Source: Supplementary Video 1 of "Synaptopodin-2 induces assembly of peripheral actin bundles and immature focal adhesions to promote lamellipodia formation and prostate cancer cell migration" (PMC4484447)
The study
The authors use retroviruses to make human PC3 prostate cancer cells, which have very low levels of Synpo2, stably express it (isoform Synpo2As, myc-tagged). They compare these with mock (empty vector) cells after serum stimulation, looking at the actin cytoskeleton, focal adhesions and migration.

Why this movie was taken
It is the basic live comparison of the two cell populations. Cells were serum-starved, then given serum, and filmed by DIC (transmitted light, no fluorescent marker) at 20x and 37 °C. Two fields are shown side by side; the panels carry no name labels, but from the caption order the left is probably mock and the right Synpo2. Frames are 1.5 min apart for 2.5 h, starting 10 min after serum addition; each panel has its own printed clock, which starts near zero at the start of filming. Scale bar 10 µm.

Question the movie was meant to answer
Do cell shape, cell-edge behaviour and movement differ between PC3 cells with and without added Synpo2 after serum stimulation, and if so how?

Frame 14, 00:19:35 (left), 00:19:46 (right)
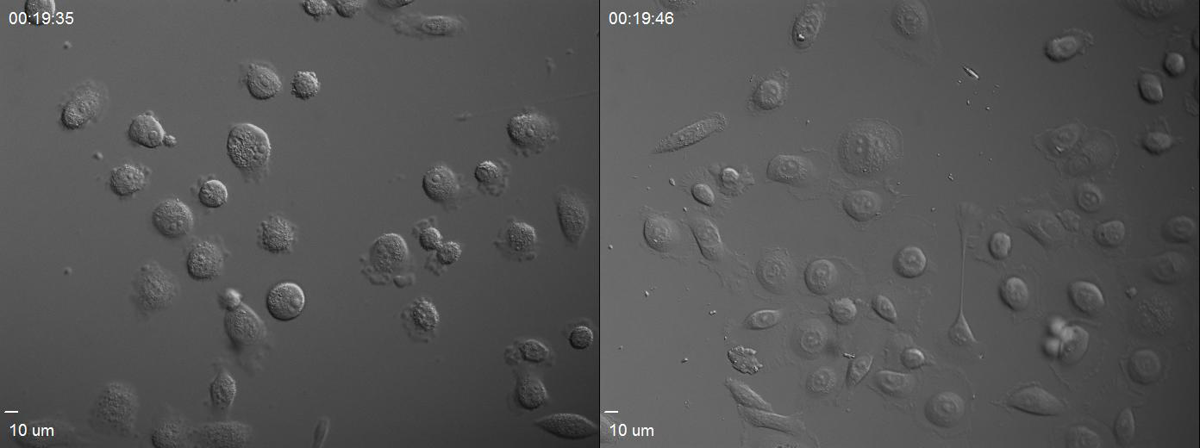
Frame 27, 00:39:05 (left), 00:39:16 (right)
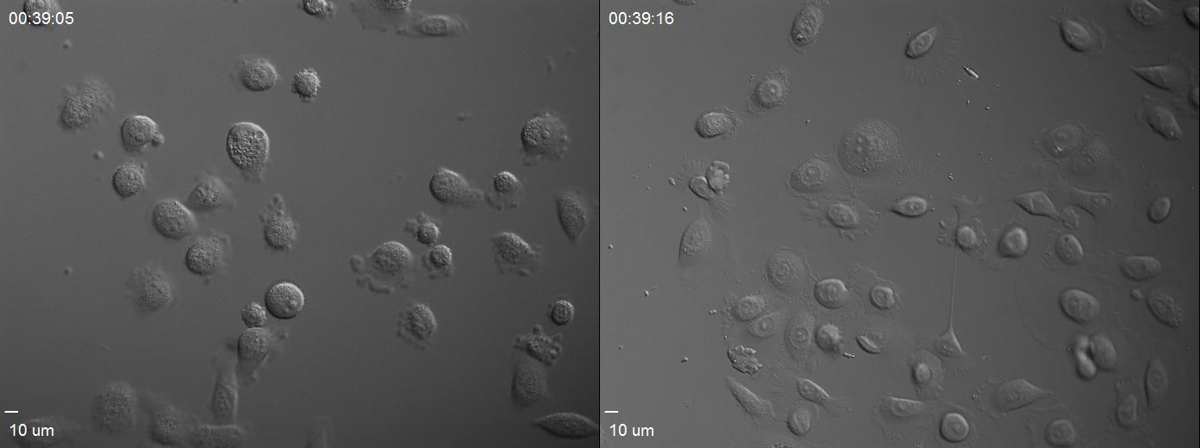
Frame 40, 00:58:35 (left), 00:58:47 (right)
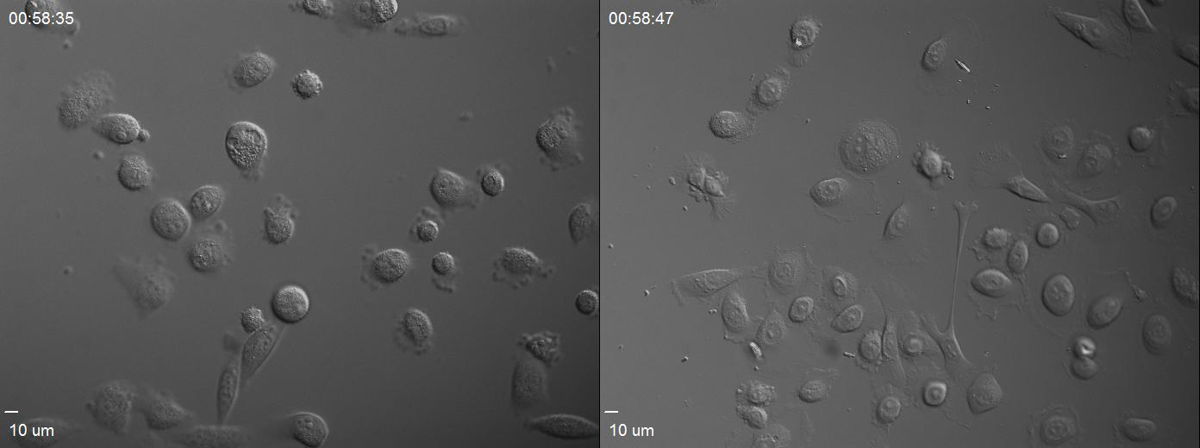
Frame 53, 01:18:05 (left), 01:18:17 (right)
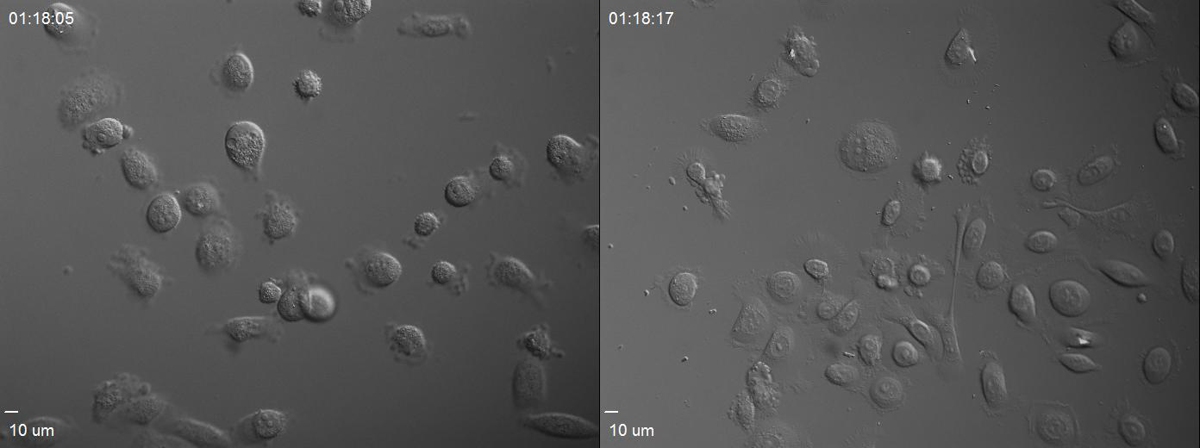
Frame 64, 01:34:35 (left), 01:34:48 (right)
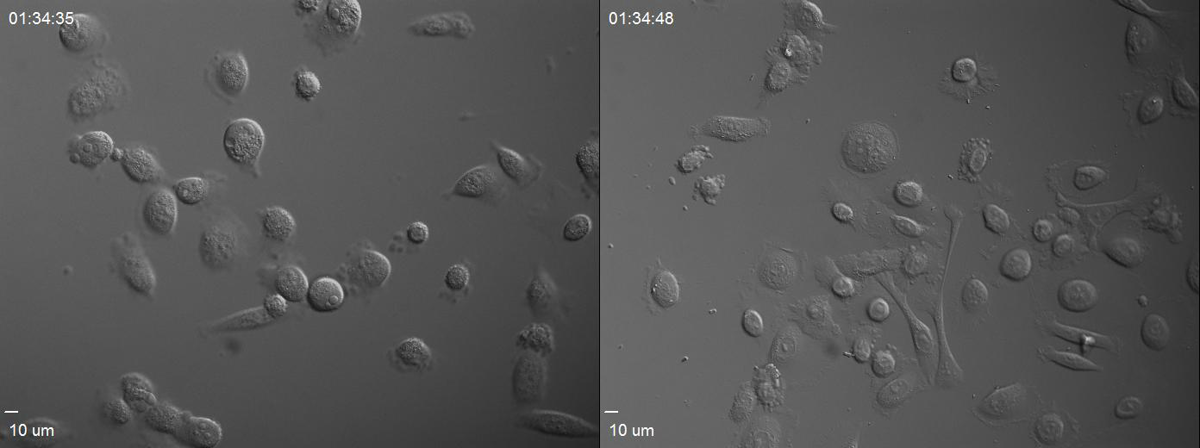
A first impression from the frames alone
A long-lived bulge becomes a knobbly bead on a thin stalk, resembling a large-oncosome or cytoplast-like fragment that is not shed. Seen: the bulge appears by frame 6. Unlike ordinary blebs here, which go within about 1.5-3 min, it persists for well over an hour and roughens. Around frames 61-66 it lies between its parent and the next cell. By frames 69-76 it is a separate-looking bead joined to the parent, at least in some frames, by a thin strand. A small body is still beside the parent in later frames. Against the scale bar it is roughly 7-9 µm. Established: prostate cancer cells, particularly highly blebbing ones, can shed micrometre-scale large oncosomes. Inference: the bead may have its own contractile cortex and be arrested before scission, and contact with the neighbour may have helped draw out the neck.

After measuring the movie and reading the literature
One cell's bulge becomes a separate bead
In one of about 30 presumed control prostate cancer cells, a bulge 8-10 µm wide appears at the edge, stays, visibly separates after about 100 minutes and then keeps beside the cell; its apparent stalk is probably stuck debris, and whether the bead is alive or truly came from that cell is untested.

The first reader saw a bulge on a presumed mock PC3 cell that became a knobbly bead on a thin stalk, still unshed. The bulge and bead are real, in one of about 30 cells in the field. The stalk and 'not shed' need correcting.

What could not be tested comes first. Without labels I cannot show that the bead is cytoplasm from this cell, lacks a nucleus, or was severed. The one possible test of a living, reshaping surface was equivocal. Its texture changes more than that of debris, even allowing rotation in the plane (correlation 0.89 against 0.95-0.97), but its outline fluctuates little more than debris does. So the knobbly look is seen; an active cortex is not shown.

At frames 1-4 the edge is plain. A blurred bump appears at 5-6, and by frame 11 the outline there has extended 8-9 µm while the rest of the cell barely moves. From frame 13 it is a sharp knobbly body, roughly 8-10 µm wide, held against the cell to about frame 68 and present to the end, 144 min in all. The parent keeps its nucleolus and keeps moving.

Between 69 and 78 the bead comes away: contrast bridging it to the cell falls from 6-9.5 grey levels to near noise. The 'stalk' is a bright rod on the cell that does not span the gap. The cell had picked up a speck from the dish at 51-54 that turned rod-like and bright, and a second cell did likewise. I could not follow the first speck through 57-69, so identity is inferred. The bead then moves 65 µm net beside its parent, which suggests adhesion or a tether too thin for DIC.

The best reading is a bleb or bud that did not retract and separated (about 0.55). The main rival is an existing fragment pushed out from under the cell (about 0.30): the body is blurred at first, emerges within a few minutes, and a similar free body is present in the other panel from frame 1. The other two movies cannot test it.

The source paper reports only blebbing in general. Shedding of 1-10 µm blebs by prostate cancer cells is known, and about 10 µm blebbing fragments, blebbisomes, were described in 2025, said to arise by retraction rather than from blebs. What is left as new is one timed PC3 example. A bleb-born, self-blebbing fragment would bridge the two classes, but I give that only 0.17. Membrane, actin and DNA labels, photobleaching and focal stacks would decide it.

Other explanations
1. Pre-existing fragment or apoptotic body pushed out from under the cell or landing on its edge at 5-12: about 0.30. FOR: blurred then sharp, fast emergence, a similar free body exists in the right panel, and cells here pick up specks (2 seen). AGAINST: no approaching body in frames 1-4; bump continuous with the edge when first seen.
2. Inert debris on the surface: about 0.08. FOR: outline fluctuation overlaps that of debris. AGAINST: lower texture correlation, cell-like texture.
3. Very small nucleated cell: about 0.05. AGAINST: the smallest ordinary cells are about 15 µm and no nucleus is seen, though DIC alone cannot exclude one.
4. Ordinary bleb that is drawn back: about 0.02; not drawn back by frame 101.
Separate question, the 'stalk': captured rod-like debris about 0.8; true retraction fibre or neck stump about 0.2.

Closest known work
NEAREST, opened: PMC11906356 (passages read), Blebbisomes, Nat Cell Biol 2025. SAME: bodies averaging about 9-15 µm by cell line, seen by DIC beside cancer cells, continuously blebbing. DIFFERS: they report release by a retraction with a nanotube, not from a bleb, and say large oncosomes are round and do not bleb. Here the body seems to begin as a bulge on a rounded cell and follows the parent; active blebbing is not established. The passages read give B16-F1, DKO-1, MDA-MB-231 and MV3, not PC3.
Also opened: PMC4484459 (passages read), large oncosomes of 1-10 µm from prostate cancer cells, with live frames of a bleb released by DIAPH3-silenced DU145. That is nearly the same event if the bead is a shed bleb; it differs in cell line, engineering and modal size (2-3 µm).
Abstracts only: PMC4552846 (cut anucleate fragments bleb), PMC3206950 (large blebs can trap micronuclei), PMC12540046 and PMC12905855 (blebbisome reviews).
LEFT AS NEW: one PC3 example with a timed sequence of bulge, long attachment, separation and following.

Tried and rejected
Stalk as a true neck: not preferred, since the rod does not cross the gap and speck pick-up is seen twice. Active reshaping of the outline: tested, no clear excess over debris. My earlier comparison of 0.88 with a single blurred speck at 0.99 overstated the contrast; against other debris it is 0.89 to 0.95-0.97, and the right-panel body is 0.93 against 0.95-0.97. The debris is stationary and smaller, so it is an imperfect control. Bulge uncovered by the cell drawing back: not supported. Rigid bead-rod coupling: not shown. Automatic parent segmentation unstable (area 402-1637 px), so its centroid correlations were discarded. Drift or splices as cause: rejected. The reader's 1.5-3 min lifetime for ordinary blebs was not remeasured. Mock against Synpo2 frequency: not testable with one case per field.

